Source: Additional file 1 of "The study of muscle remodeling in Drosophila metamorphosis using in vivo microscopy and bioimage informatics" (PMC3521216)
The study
The authors build software to align, view and segment long 3D time-lapse recordings of muscles in living Drosophila during metamorphosis, and test it on a genetic perturbation of the nuclear protein EAST.

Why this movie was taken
It is the case study comparing two genotypes side by side. Both panels show the dorsal abdominal muscles of an intact, living animal as maximum intensity projections of confocal stacks (10x objective). Left, control: muscle cytoplasm carries Grasp65-GFP (green) and nuclei Histone-mKO (red), driven by the muscle driver Mef2-GAL4. Right: muscles overexpress a truncated EAST, EAST(1-1902)-GFP, which is nuclear and also green; tau-GFP (green) labels the cytoplasm and Histone-mKO (red) the nuclei. Frames are 30 min apart. The printed clock (hours:minutes) is set to zero in both panels at the onset of the prepupal to pupal transition, about 12 h after pupariation; it runs from -6:00 to about 88 h. No scale bar.

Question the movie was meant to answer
Does overexpressing truncated EAST in muscle alter what the dorsal abdominal muscles do during metamorphosis, and if so, when and in what way?

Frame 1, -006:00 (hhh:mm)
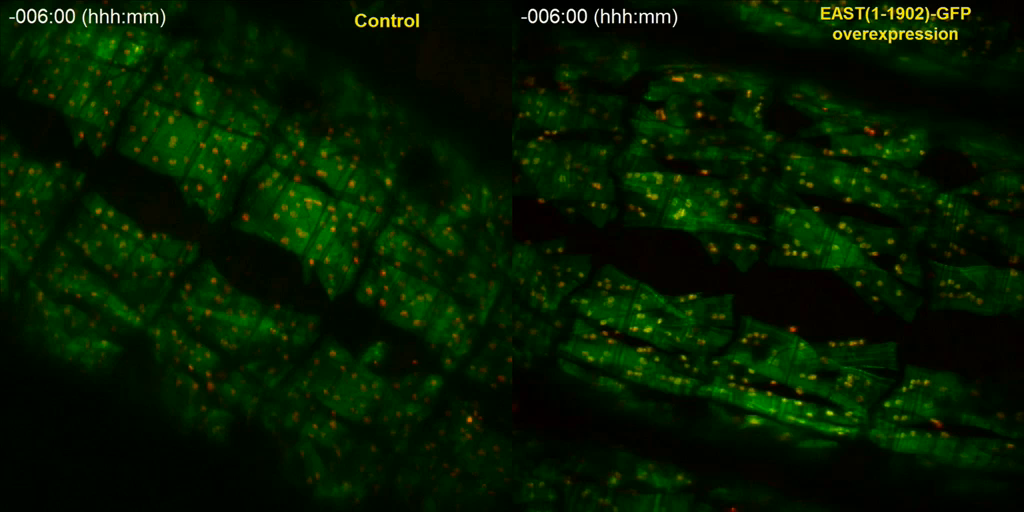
The dorsal abdominal muscles seen here are larval body-wall fibres, each a multinucleate syncytium anchored to the epidermis at segment borders. At about 6 h after pupariation they are still largely intact. In both animals flat fibres repeat segment by segment on either side of a muscle-free strip, probably the dorsal midline, and Histone-mKO marks many separate nuclei in each fibre.

From other work, ecdysone sorts these muscles into two fates. Most, including the external obliques, are dismantled in the prepupa and early pupa. A set of internal obliques survives, thins, then regrows into temporary muscles used at eclosion. The experiment asks whether excess truncated EAST, a nuclear protein, changes which fibres survive, or when and how they remodel.

Control fibres form broad, nearly continuous sheets with nuclei spread across them. EAST(1-1902) fibres already look narrower in places, with wider gaps, fanned ends and nuclei often in rows, so an effect may predate metamorphosis, since Mef2-GAL4 also drives expression in larval muscle. With one animal per genotype, differences in contraction or viewing angle could contribute. Tau-GFP labels microtubules and Grasp65-GFP labels Golgi, so cytoplasmic texture and brightness cannot be compared directly. Stronger GFP in the overexpressing nuclei fits nuclear EAST-GFP.

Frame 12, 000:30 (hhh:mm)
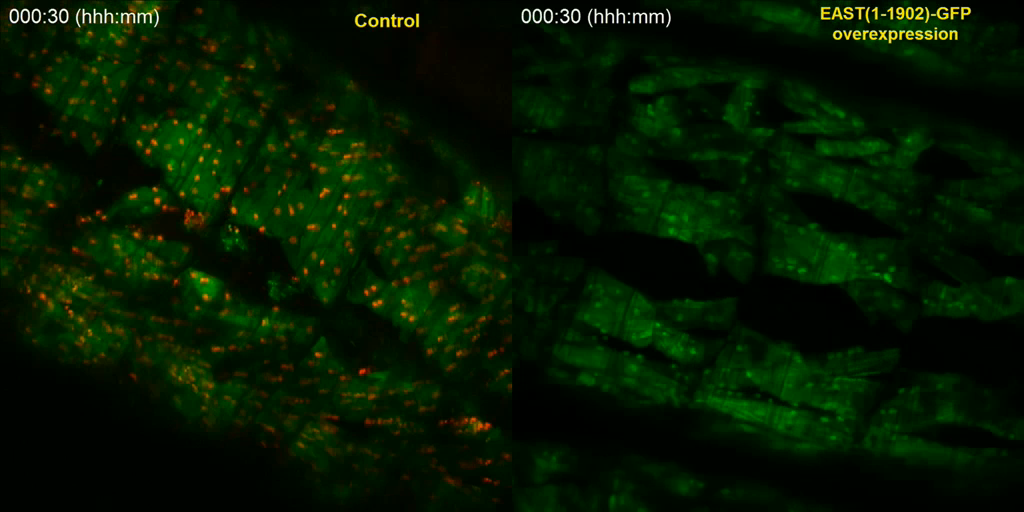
The control's medial fibres begin to fail just before the prepupal-pupal transition, while most larval muscle still stands. This frame reads 0:30 but follows -1:00, so it is probably -0:30 with its minus sign lost. Control fibres hold their segmental layout until about -1:30. Beside the midline, some then draw in, lose their straight edges and bulge into the gap next to granular clumps and bunched nuclei. The brightest Histone-mKO nuclei gain about 40% from -6:00, mostly after -2:00, which fits chromatin condensing in doomed muscle. In other work, dorsal external obliques lose their rectangular shape and their nuclei brighten before head eversion (PMC4855724). Many nuclei also look streaked or doubled, probably because the body wall contracts while each stack is acquired. Earlier flickering speckle in the gap may come from the beating heart.

EAST(1-1902) fibres keep their places and most of their outlines, with only a few looking shorter or rounder. Their Histone-mKO signal vanishes and returns between frames, so its absence now is an acquisition fault, not nuclear loss, and nuclear condensation cannot be compared. Less distortion here may reflect less movement as well as later histolysis.

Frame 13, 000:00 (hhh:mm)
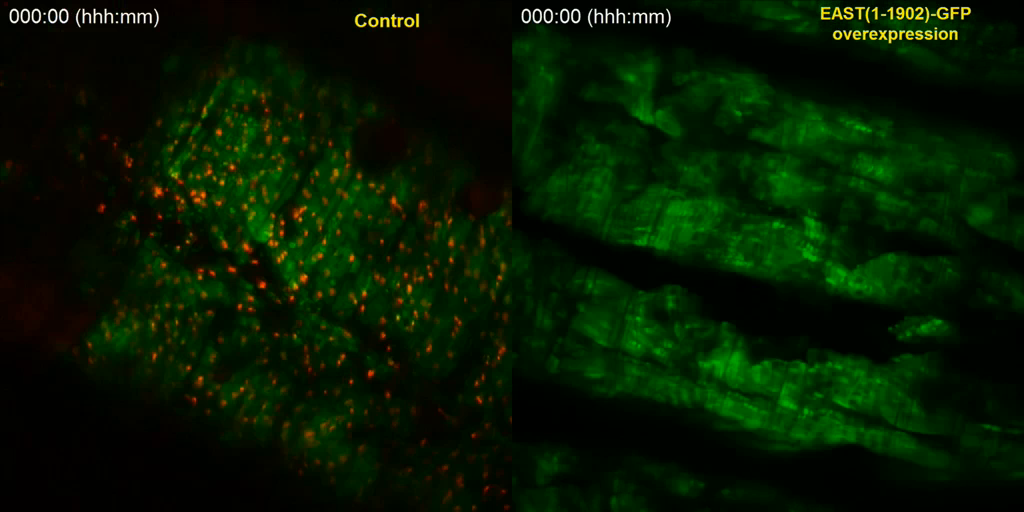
At the prepupal-pupal transition the control abdomen is driven backward and compacted while its medial fibres come apart. The front edge of the muscle field retreats by about a quarter of the panel width in the last half hour, nuclei crowd together and the midline gap nearly closes. Displacement explains the smaller field, but not everything: ahead of it and along the midline, Histone-mKO nuclei now lie free of any muscle sheet. Such loose nuclei rise from about 1% of those counted at -2:00 to nearly a fifth. Lateral sheets remain. In other work, head eversion compresses the abdomen and shifts it backward (PMC4855724), and the contractions that drive it shatter already weakened external obliques; the head is not visible here.

EAST(1-1902) fibres now deform too: edges buckle into scallops, gaps between segments narrow and the midline strip becomes more continuous. This animal is therefore not simply still, yet its medial fibres bend without breaking. Its GFP-bright nuclei blur into fine streaks, probably from movement during acquisition, so loss of single nuclei could be missed.

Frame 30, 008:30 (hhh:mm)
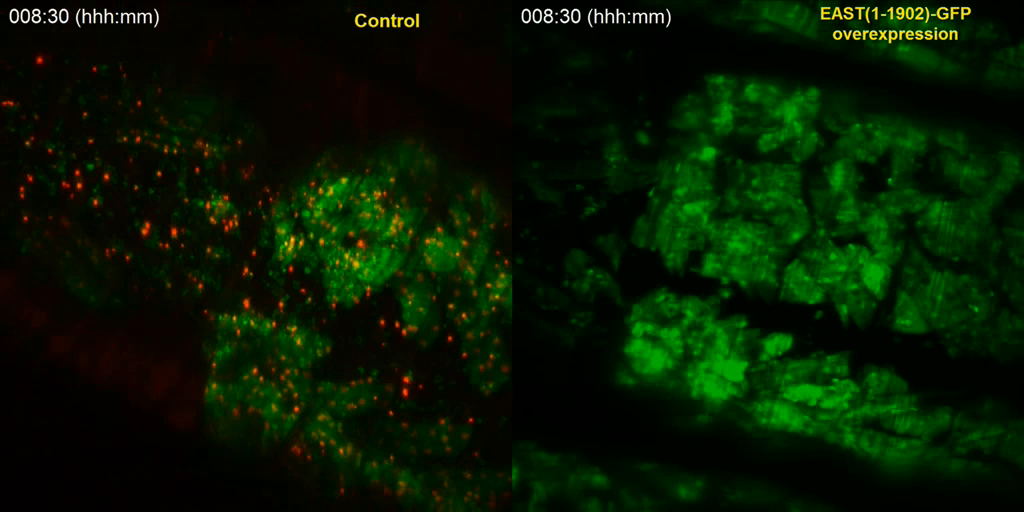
Both animals complete the same backward shift of the abdomen, but only the control loses its medial sheets in doing so. The control's muscle field moves back until about 2:30 and then stays put. The space it leaves in front is therefore the new thorax, not a region where abdominal muscle was selectively lost. Scattered Histone-mKO nuclei and small Grasp65-GFP fragments drift there, as expected of sarcolytes in hemolymph. Within the control abdomen, loose nuclei and gaps replace the sheets beside the midline by about 2:00, while rounded fibres and lateral blocks keep evenly spread nuclei. From about 5:30, faint paired bands with rows of nuclei show in the thorax, possibly the larval fibres that template flight muscle.

EAST(1-1902) fibres shorten into segmental blocks separated by clefts by about 1:00. Shortening itself is normal: control internal obliques lose nearly half their length across head eversion (PMC4785973). The medial blocks stay whole at 8:30, except for one rounded piece beside the midline, probably a detached fibre, which collapses by 7:00. The most anterior blocks turn brighter and clumpier, perhaps early histolysis. Persistence of medial sheets is the first clear sign of delayed breakdown.

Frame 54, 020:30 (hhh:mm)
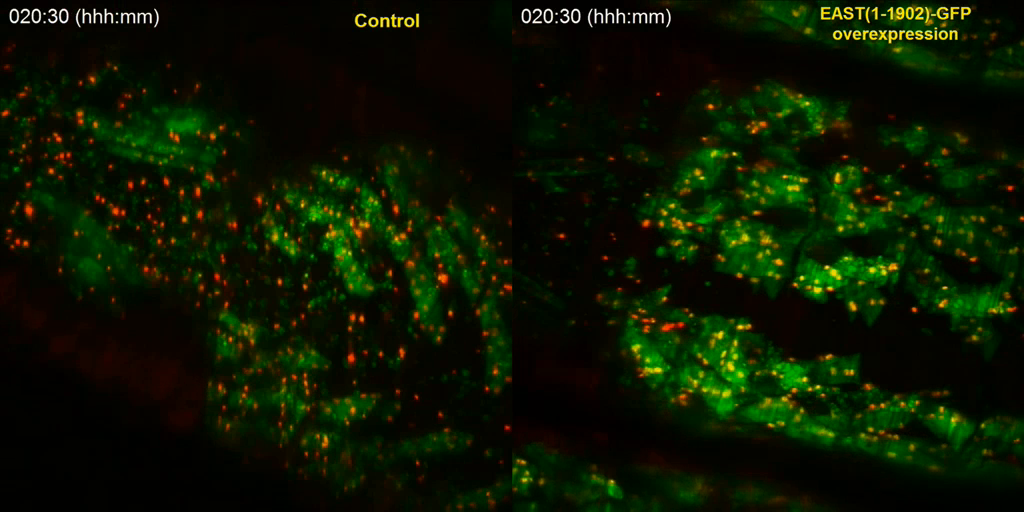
A second round of histolysis strips the control's lateral muscle, while the EAST(1-1902) animal only now begins to lose its medial sheets. From about 10:30 the control's compact blocks hollow out and separate into narrow strands, while loose Histone-mKO nuclei and Grasp65-GFP granules fill the spaces. This fits death of the later, more lateral external obliques around surviving internal obliques. The paired thoracic bands brighten after about 14:30. They are probably flight muscle forming on larval templates, since Mef2-GAL4 is also active in myoblasts.

EAST(1-1902) blocks stay coherent until about 14:30, and returning Histone-mKO signal confirms that their nuclei persist. One fibre beside the midline then shortens and brightens by 16:30, turns granular from about 17:30 and is largely fragmented by 20:30. A fibre across the midline and the next one toward the tail also start to fray, while more anterior medial blocks remain whole. Smooth, pointed tips beneath the fragments keep their nuclei, probably internal obliques lying below. Such selective collapse suggests programmed, fibre-by-fibre death rather than general tissue damage. Truncated EAST therefore seems to delay histolysis by more than half a day without abolishing it. The clumpy anterior blocks of 8:30 largely persist.

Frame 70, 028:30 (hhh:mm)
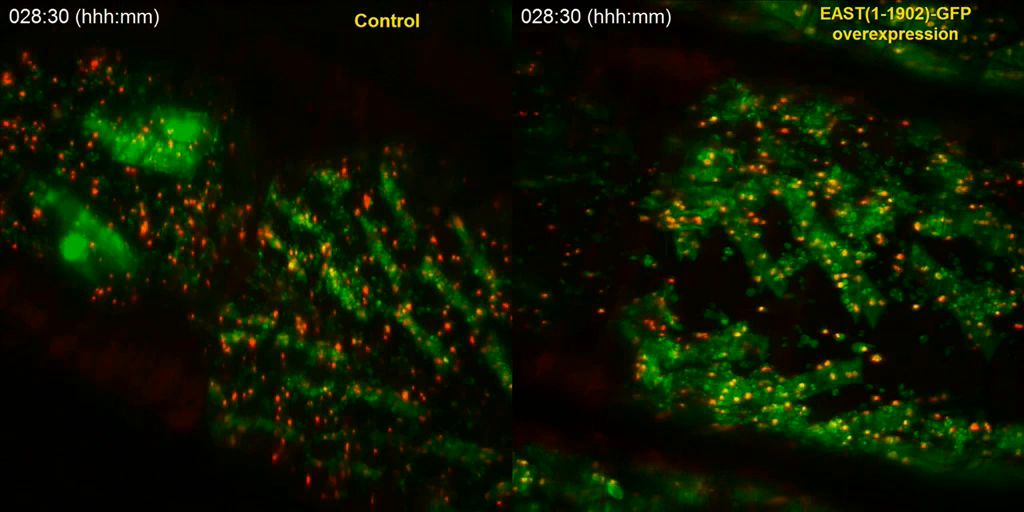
The death that truncated EAST delayed now spreads through the medial fibres and begins to uncover survivors. The fraying fibre beside the midline breaks into rounded bodies by about 24:30. These spread over the next hours, leaving loose nuclei and small vesicle-like fragments in the midline gap by 28:30. The bodies are probably sarcolytes, some perhaps inside phagocytic blood cells. Neighbouring blocks follow, opening holes from about 26:00, though lateral and anterior sheets still stand. Oblique fibres with pointed ends and rows of nuclei stay intact within the debris, as expected of internal obliques lying beneath external ones.

The control reached a comparable stage many hours earlier. Its debris now thins, leaving slender, separate oblique strands. EAST(1-1902) survivors look broader, so thinning may also be reduced, although remaining debris overlies them and tau-GFP and Grasp65-GFP outline fibres differently.

The control's two thoracic bands brighten steadily and become solid. Their paired arrangement and position favour dorsal longitudinal flight muscle. In other work these muscles form on surviving larval fibres that act as templates (PMC4785973), so a larval origin and a flight-muscle fate are compatible.

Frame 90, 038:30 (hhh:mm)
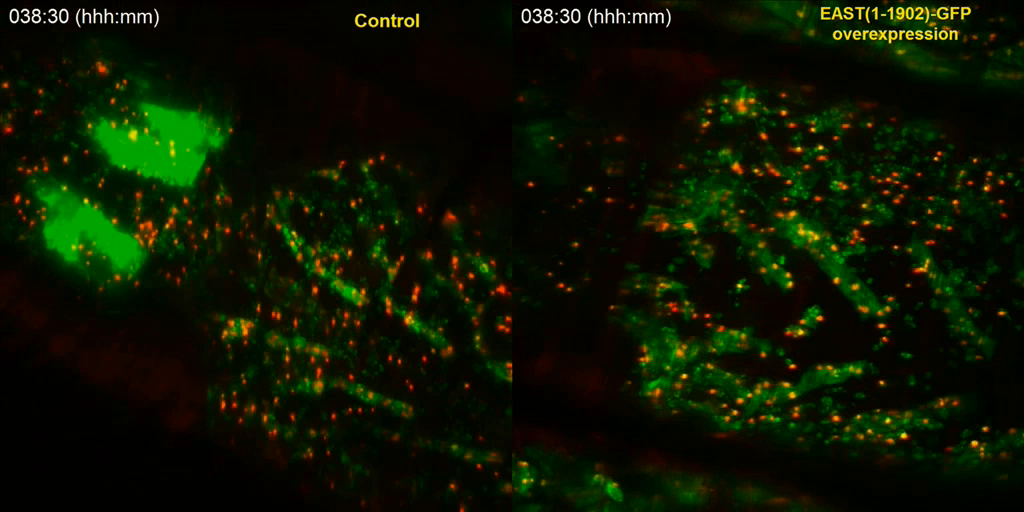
Both animals now thin their surviving abdominal fibres as debris clears, with EAST(1-1902) still behind. Its sheets loosen between about 30:00 and 35:00 into scattered nuclei and small tau-GFP vesicles, exposing discrete oblique fibres that narrow by 38:30. I earlier suggested reduced thinning. Some of that breadth was probably overlying debris, so delay fits better, although these fibres still look thicker than the control's. A small clump of nuclei and rounded bodies gathers in the midline gap from about 34:30 and looks elongated by 38:30. It is not seen to split from a fibre, so it is probably collected sarcolytes.

Control strands become slender and patchy, probably atrophying before regrowth; no thickening is evident yet. Nuclei begin to bunch along some strands, and loose nuclei between them may include adult myoblasts as well as remnants of dead fibres.

The control's thoracic masses brighten strongly, stay compact to about 35:00, then lengthen by 38:30. In other work, dorsal longitudinal flight muscles compact at about 30 h after pupariation and then re-extend (PMC11081514). The same sequence here, about half again as late, strengthens that identification and suggests slower development, as in cooler rearing. Saturated GFP hides internal structure.

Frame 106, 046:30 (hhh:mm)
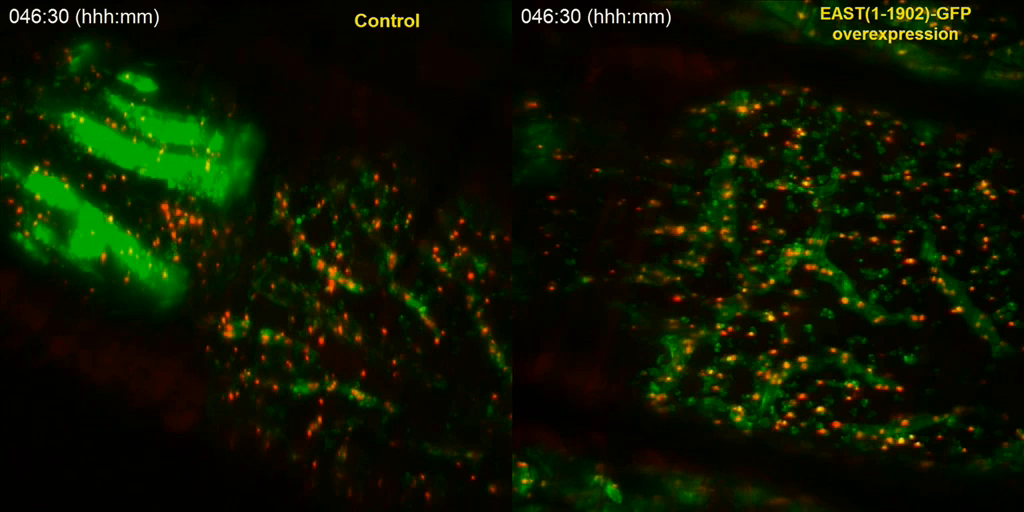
Surviving abdominal fibres keep atrophying in both animals, and their nuclei move. In the control, nuclei that were spread along the strands gather into tight clumps by about 42:30 to 46:30. In other work this is a normal step of remodeling: nuclei of internal obliques migrate away from the fibre ends between about 29 and 47 h after head eversion while the fibre thins (PMC5504860). Neither animal has visibly begun regrowth.

EAST(1-1902) fibres narrow into slender, bent strands, and the remaining lateral and anterior sheets open into loose nuclei and tau-GFP vesicles that increasingly occupy the former midline gap. The clump there breaks up by about 43:30, as expected of debris. These fibres now approach the slender control strands, favouring late thinning over blocked thinning, although several still look thicker and more continuous, which tau-GFP could exaggerate.

The control's thoracic muscles lengthen about 1.7-fold along the body axis between 36:00 and 44:00, then slow, while clefts progressively separate the broad mass into parallel fibres. This matches re-extension of dorsal longitudinal flight muscles. A branch at a different angle beside the other mass may be a dorsoventral muscle. Only a dim patch at the front edge of the EAST(1-1902) view could be thoracic muscle, too little to judge the construct's effect there.

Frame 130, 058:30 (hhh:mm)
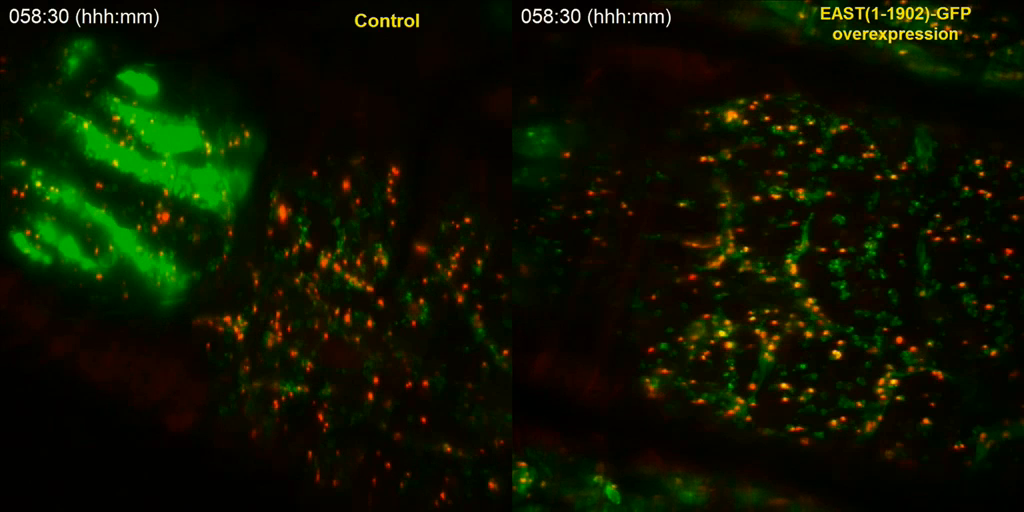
The EAST(1-1902) fibres I had called survivors are now losing their shape as well as thinning. The central oblique fibre withdraws its far arm between about 48:30 and 54:30. It bends toward the transverse direction and gathers its nuclei into short clusters along thin tau-GFP tails. The more posterior fibre is drawn out at one end to a fine filament by about 52:30, swings round and is largely lost by about 56:30. Shortening and bending suggest that fibre ends lose anchorage or tension, so late death now rivals extreme atrophy, and calling all of them survivors was premature. Clustered nuclei alone are not a defect, since control nuclei cluster too. Tau-GFP vesicles linger between the fibres, so debris clearance is slow.

Control strands fade to short, dim pieces, but many of their nuclei stay bunched along the same oblique tracks, which fits extreme atrophy better than loss. Neither animal shows regrowth, though falling reporter signal could hide faint fibres.

The control's thoracic muscles lengthen little now. Clefts widen, most clearly from about 54:30, and the oblique branch gives way to parallel fibres, probably as flight-muscle fibres become distinct or shift in view.

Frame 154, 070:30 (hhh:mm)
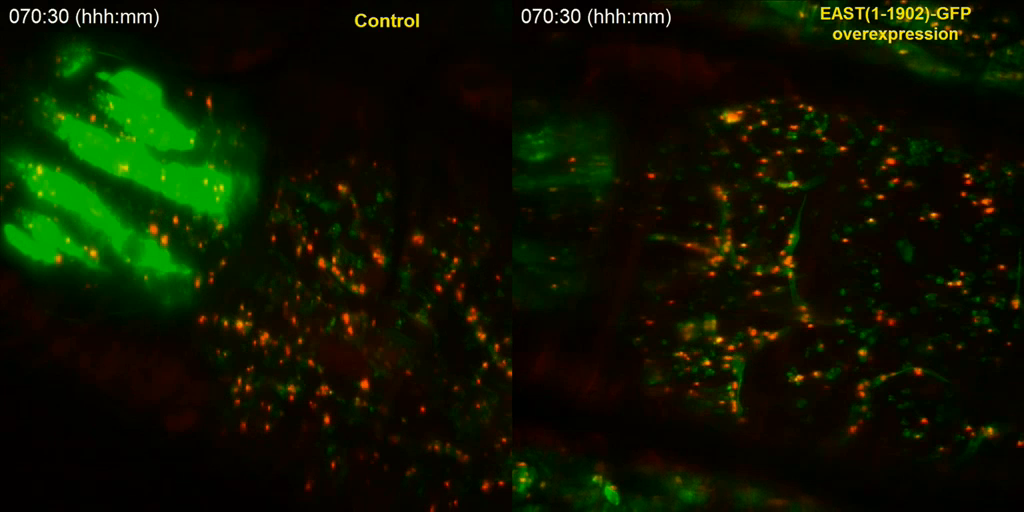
Control flight muscles now grow mainly in girth, while abdominal fibres show no thickening in either animal. The control's thoracic fibres fill in and broaden, mostly by about 66:30, and two neighbouring pairs close together by 70:30, reversing the cleft widening I noted earlier. Their bright area rises by about three quarters over this interval. Myofibril and cytoplasm growth probably drives this, although saturated Grasp65-GFP exaggerates width. In the control abdomen the cytoplasmic signal stays thin, but nuclei hold the oblique tracks of the earlier strands and clumps begin to loosen into short rows. This could be the start of the outward nuclear migration that follows clustering in other work (PMC5504860).

In the EAST(1-1902) abdomen, tau-GFP vesicles thin out gradually, to about half their number at 48:30 by about 72 h, probably through delayed phagocytic clearance. The remaining central fibre does not disappear. It straightens into a thin transverse filament with nuclei clustered along it, and a lateral remnant draws into a fine arch. These look like attached, extremely atrophied remnants, though not functional muscle.

Bands at the thoracic edge brighten and become striped by about 68:30. They are probably flight muscle, but too little shows to compare growth.

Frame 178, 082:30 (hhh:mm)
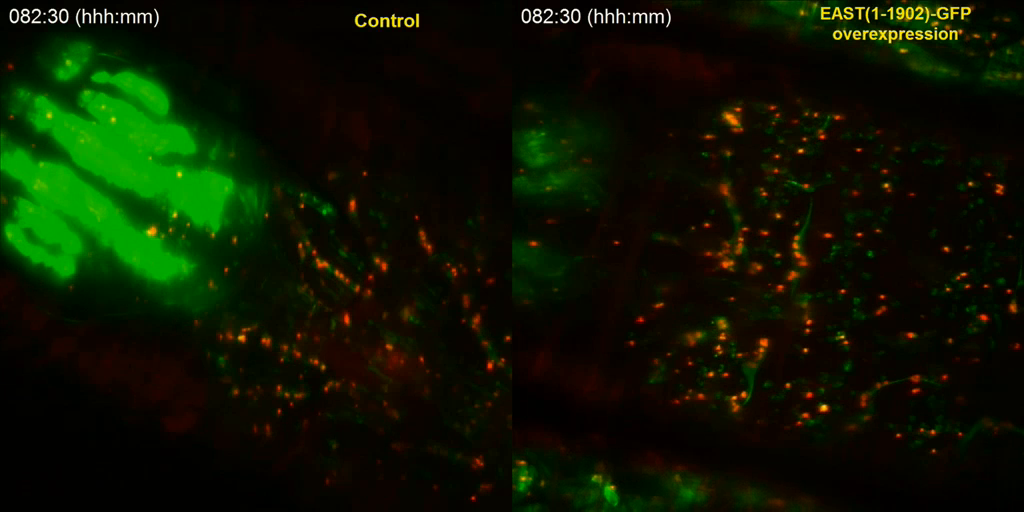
The abdomen and thorax now diverge further in the control. Its flight muscles keep growing: their bright area rises by about two fifths between 71:00 and 83:00, mostly as girth, while the tapered anterior ends also fill in. Rising brightness at those tips may exaggerate the length gained. A cleft opens in the outermost bundle from about 76:30, so fibres remain distinct as they grow. Bands crossing them come and go between frames and are probably not breaks.

Control abdominal nuclei resolve into oblique single-file rows, clearest from about 74:30 to 82:30, as stray nuclei become sparser. The rows lie along the tracks of the earlier strands, where nuclei had been clumped. In other work, internal obliques spread their clustered nuclei back along the fibre midline as they regrow (PMC4785973), so these are probably spared fibres entering late remodeling. New adult muscle is an alternative. Too little Grasp65-GFP outlines them to show thickening, and darkening cuticle could also dim late signal.

EAST(1-1902) abdominal remnants neither regrow nor disappear. The central filament and lateral arch keep their nuclei, consistent with lasting attachment, while tau-GFP vesicles shrink or thin out, probably through continuing clearance. The striped thoracic bands blur by 82:30, so flight-muscle growth still cannot be compared. Delayed breakdown remains the best-supported effect of the construct.

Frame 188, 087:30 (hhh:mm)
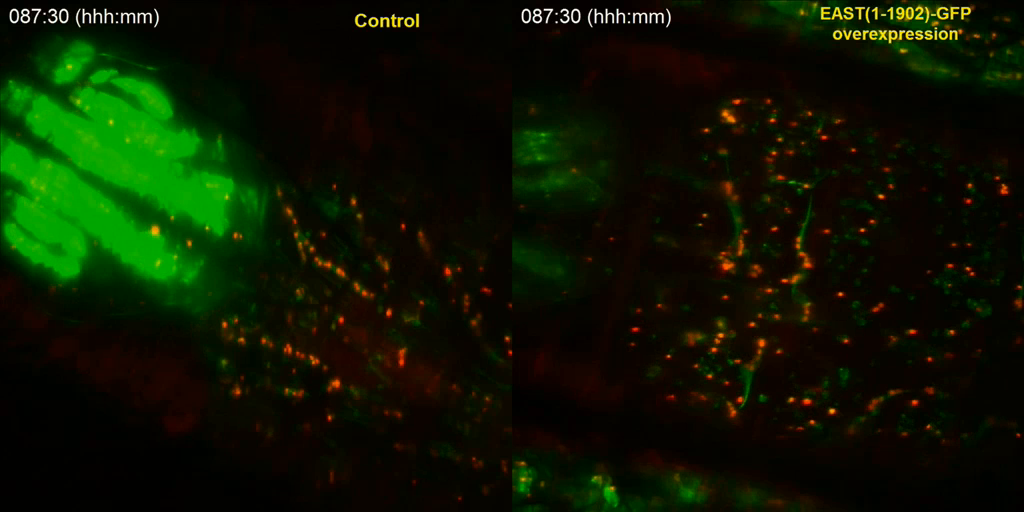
Both muscle systems change slowly now, about 100 h after pupariation, and neither animal visibly emerges. In other work eclosion follows head eversion by about 107 h at 22°C but 75 h at 25°C (PMC4855724). The late flight-muscle timetable here fits the cooler value, so remodeling may have many hours left. Control flight muscles keep their clefts and still broaden slightly, their bright area rising only about 7% since 83:00, so growth has slowed rather than clearly stopped. Saturated Grasp65-GFP could hide continuing myofibril maturation.

Control abdominal nuclei hold their rows, roughly along the body axis, as expected of longitudinal or oblique fibres. In EAST(1-1902), the slender tau-GFP strands with clustered nuclei lie mainly across the axis. They persist without thickening, while the lateral arch's cytoplasm fades although its nuclei remain. Abnormal orientation may therefore accompany delayed breakdown, probably through lost or altered attachment. Thickening into eclosion muscle is not resolved in the control, so its absence in EAST(1-1902) cannot be assigned to the construct.

Thoracic bands in EAST(1-1902) look striped again, so their blur at 82:30 was transient, not a loss of muscle structure. With one animal per genotype, delayed histolysis remains the clearest difference, and misorientation needs replication.

